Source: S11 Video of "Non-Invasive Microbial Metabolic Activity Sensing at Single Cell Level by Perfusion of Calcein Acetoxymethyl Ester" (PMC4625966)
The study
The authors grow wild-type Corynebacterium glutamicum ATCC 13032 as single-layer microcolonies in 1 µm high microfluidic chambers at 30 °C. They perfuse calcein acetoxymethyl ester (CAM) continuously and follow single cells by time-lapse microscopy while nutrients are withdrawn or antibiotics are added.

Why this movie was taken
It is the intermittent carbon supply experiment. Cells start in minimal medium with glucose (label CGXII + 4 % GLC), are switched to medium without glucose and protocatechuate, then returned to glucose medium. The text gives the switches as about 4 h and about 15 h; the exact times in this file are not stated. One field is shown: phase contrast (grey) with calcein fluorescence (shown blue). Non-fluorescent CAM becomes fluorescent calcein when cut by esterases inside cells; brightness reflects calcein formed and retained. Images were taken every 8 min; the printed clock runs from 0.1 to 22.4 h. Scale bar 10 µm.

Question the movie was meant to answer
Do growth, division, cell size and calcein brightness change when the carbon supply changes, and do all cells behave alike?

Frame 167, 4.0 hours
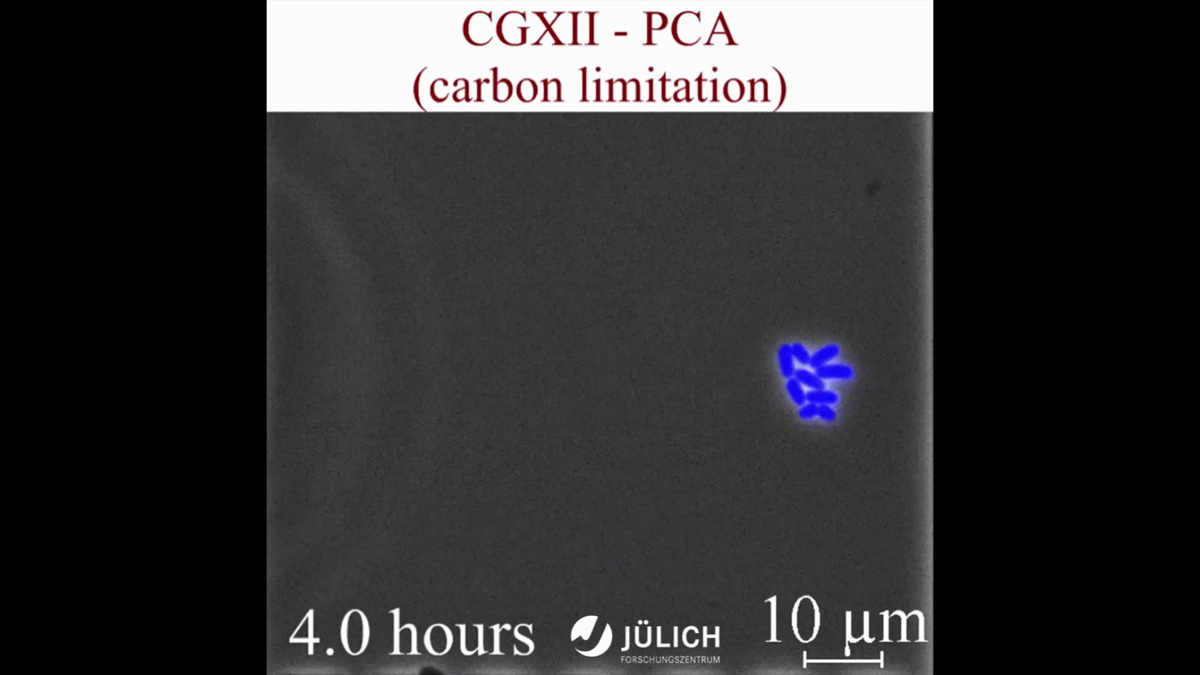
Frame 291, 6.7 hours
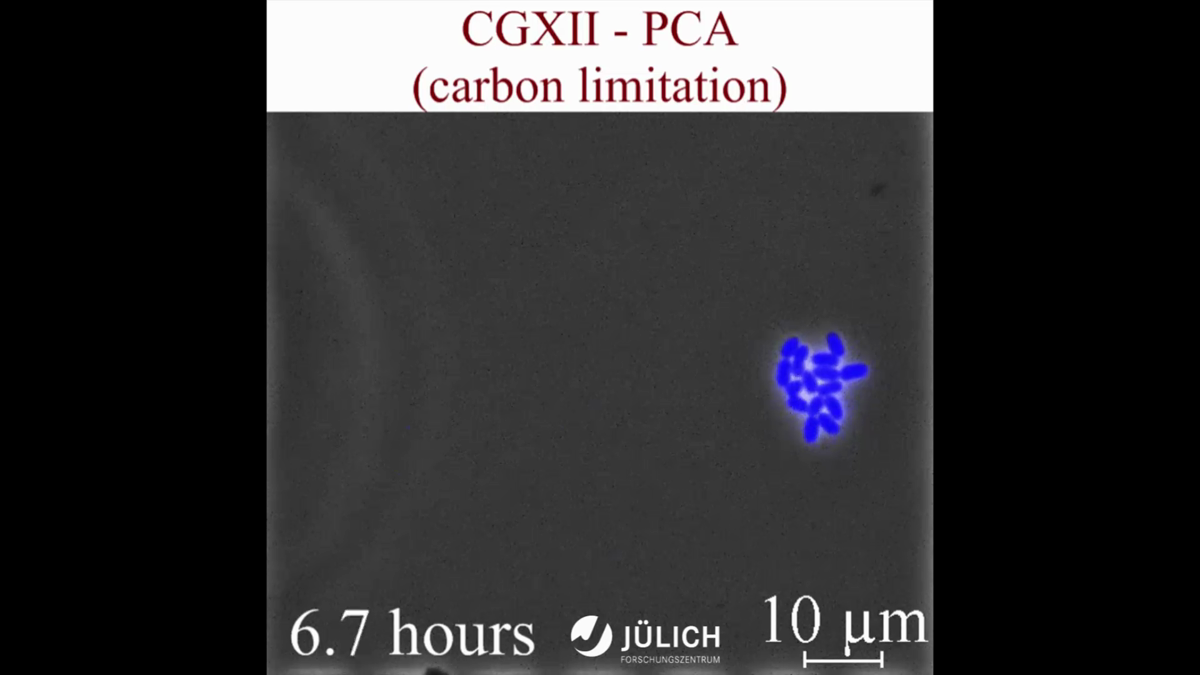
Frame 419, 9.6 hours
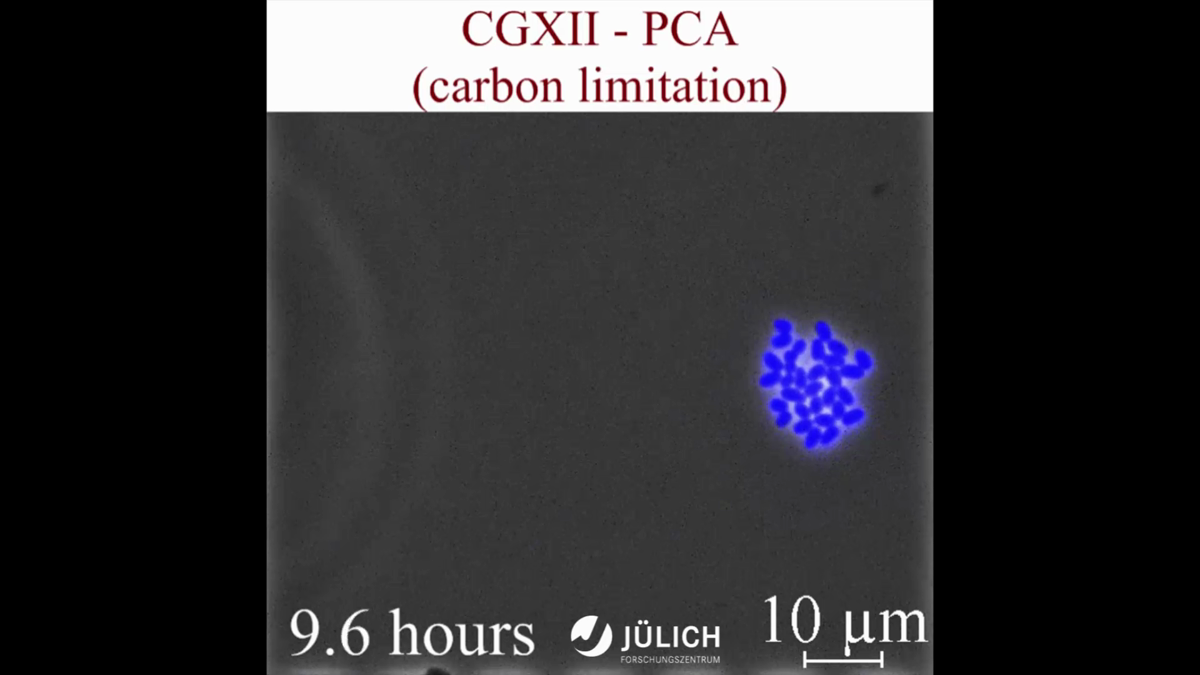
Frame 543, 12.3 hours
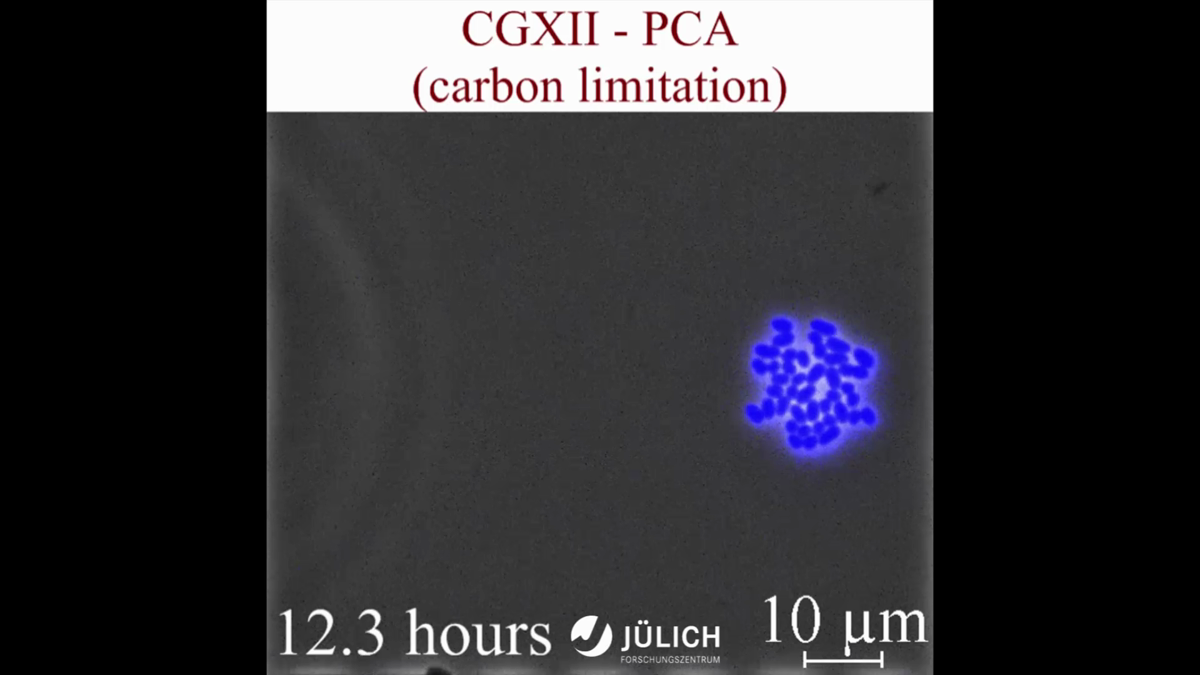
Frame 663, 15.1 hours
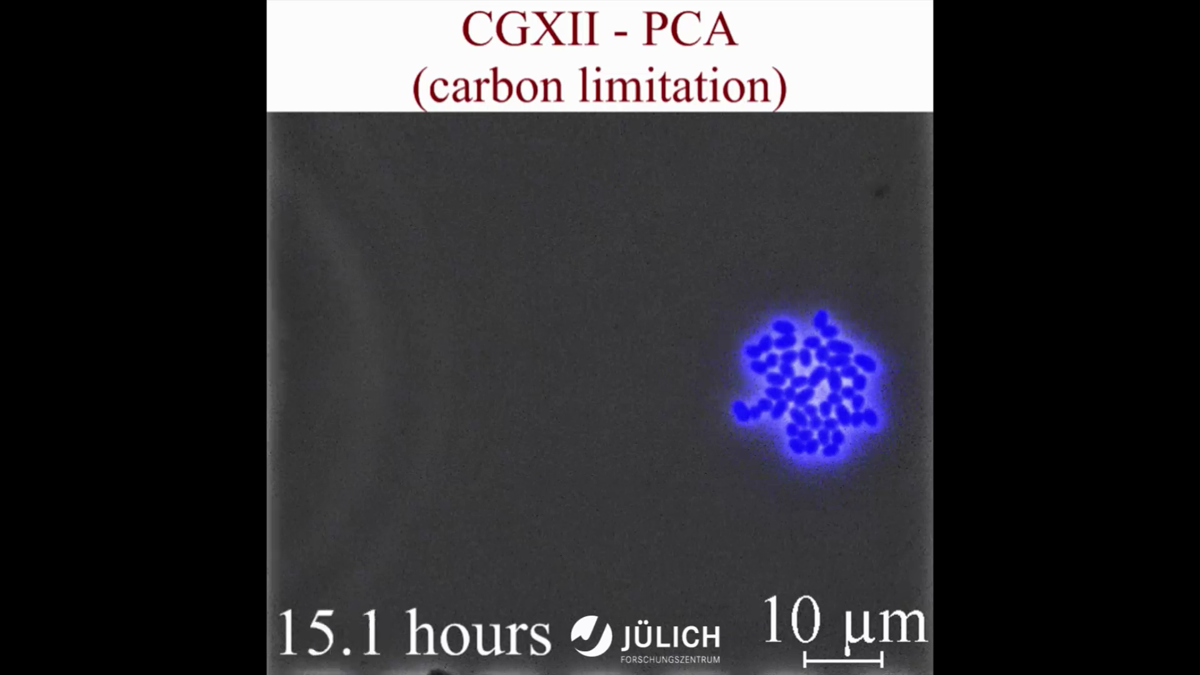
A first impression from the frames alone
Growth continues for many hours in medium labelled carbon-limited, after a delay. Frames: cell number rises from 9 to the high forties. Total cell area rises about 2.8-fold by my notes, after near-stasis until about 4.8 h. Established: spare chromosomes and a committed cycle can support reductive division but cannot supply that much new mass, and glycogen is not a long-term reserve in this species. Established chemistry: cutting the AM esters of CAM releases acetate and formaldehyde, and this species grows on acetate. Inference: the stall followed by renewed growth looks like a small diauxic lag onto a trickle substrate, perhaps products of the probe or its solvent, or residual glucose. If so, the reporter would be feeding the cells it is meant to observe passively.

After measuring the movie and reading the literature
Bacteria keep growing slowly after sugar is removed
After glucose was taken away, the bacteria nearly stopped enlarging for about an hour and then grew slowly for many hours; the paper's own graph shows this, and its dose series gives no sign that the fluorescent dye was feeding them.

Whether the dye or anything else fed these cells is untested: the paper has no starved colony without CAM. What can be settled is whether they grew. They did.

In S11, phase contrast alone (calcein overlay excluded) shows total cell area rising 2.5- to 2.8-fold at the three main cuts between 4.1 and 15.1 h, while the count went from 10 to 47. Cells became short, so division outran growth. Growth rate fell from about 0.43 per hour to 0.035 to 0.047 at 4.2 to 5.0 h, returned to 0.17 to 0.19 at 5 to 7 h, and decayed to 0.033. So the delay is a near-stop, not a complete one.

The same course appears in S12, making 2 of 2 carbon-limitation movies. Its three clusters grew 2.2- to 2.3-fold, although only two of the three nearly stopped. Neither of two iron-withdrawal movies stalls at the switch. The PCA-withdrawal movie dips partly, to 0.21 to 0.26 per hour, so the switch or loss of PCA may add to the pause, but does not reproduce its depth.

The source paper plots all this. Fig 7D, a mean of ten colonies, shows drop, rebound and decay. The text reports declining growth with continued division into smaller cells and does not discuss the rebound. In Fig 4 the rebound is not constant: three of five dose arms lack a clear one.

The idea that the probe feeds the cells is poorly supported. Starved growth in Fig 4, read by eye, is 2.2-, 1.9-, 1.4-, 2.5- and 1.4-fold from 12 to 139 uM. It does not follow actual conversion either: Fig 5A peaks at 46 uM, where growth is lowest or near it, and is minimal at 12 uM, where growth is high. If calcein stays inside starved cells, even 10 mM would free about 2 to 3 fmol of carbon against 200 to 400 needed (assumed cell volume and density). Hydrolysis in the perfused medium could supply enough, so a small chance remains. The surrogate test in Fig 6A was done with glucose and does not bear on starvation.

More likely, though inferred, is a falling supply of other carbon: carry-over from 4 % glucose medium, helped early by reserves. Glycogen of about 55 mg per gram dry weight is too little alone, but area is not mass.

E. coli microcolonies also slow without fully stopping when glucose is washed out; another chip study finds immediate arrest. The finding is real, repeats, and is already in the paper's plots. Its modest lesson is that "carbon-free" here was not growth-free.

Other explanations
1. CAM ester products feed the cells: about 5 %. For: full hydrolysis in the perfusate would carry about 83 pmol acetate carbon per min per channel, far above the 200 to 400 fmol the colony gained (assumed volume and density). Against: starved growth does not rise with dose; by-eye integrals of Fig 4 are 2.2, 1.9, 1.4, 2.5 and 1.4-fold at 12, 23, 46, 93 and 139 uM. Nor does it follow measured conversion: Fig 5A is highest at 46 uM (about 0.0025 per min) and lowest at 12 and 139 uM (about 0.0003 to 0.0004), yet 12 uM grew more than 46 uM. If calcein stays inside starved cells, 10 mM retained would free only about 2 to 3 fmol carbon. Open: extracellular hydrolysis with toxicity at high dose.
2. Solvent carbon: about 4 %. Solvent not stated in the text read; if it scales with CAM the dose argument applies.
3. Other medium components, PDMS leachables or products of upstream cells: about 20 %. A constant source alone does not explain the decay.
4. Reserves with area rising more than mass: about 18 %. Fits the decay; phase area cannot exclude it.
5. Osmotic change from removing about 222 mM glucose, or the switch itself, may shape the stop (S5 dips partly too); it cannot give a 2.6-fold rise over 11 h.
6. Segmentation or focus artefact for the whole rise: under 3 %; five cuts, two channels and counts agree.

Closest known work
PMC4625966 (source, opened): same experiment, same growth-rate curve. Left as new: only the question of which carbon supports the growth, unanswered here.
PMC11773413 (opened by passages), nearest independent paper: E. coli microcolony area after washing glucose out "immediately stagnated but did not completely stop", slow growth dependent on lipid turnover. Differs in species and in testing an internal source.
PMC13639054 (opened by passages): E. coli stop elongating at once, then divide reductively. Same reductive division; opposite on growth.
PMC3755335 (opened by passages): C. glutamicum glycogen about 55 mg/g dry weight on glucose and not a long-term store; not a starvation movie.
PMC10854032 (opened by passages): yeast glucose oscillations; method only.
One search found no paper on AM-ester dyes feeding bacteria.

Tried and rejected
Rim cells larger than inner cells as evidence of a perfused trickle: seen in S11 under starvation, but also in iron movies with glucose plentiful and after glucose returned, so geometry or phase halo. Area jump at the switch as osmotic swelling: also in S6 and S5, and absent in the largest S12 cluster (2135 to 2147 px), so not used. An earlier segmentation returned nothing and was redone.

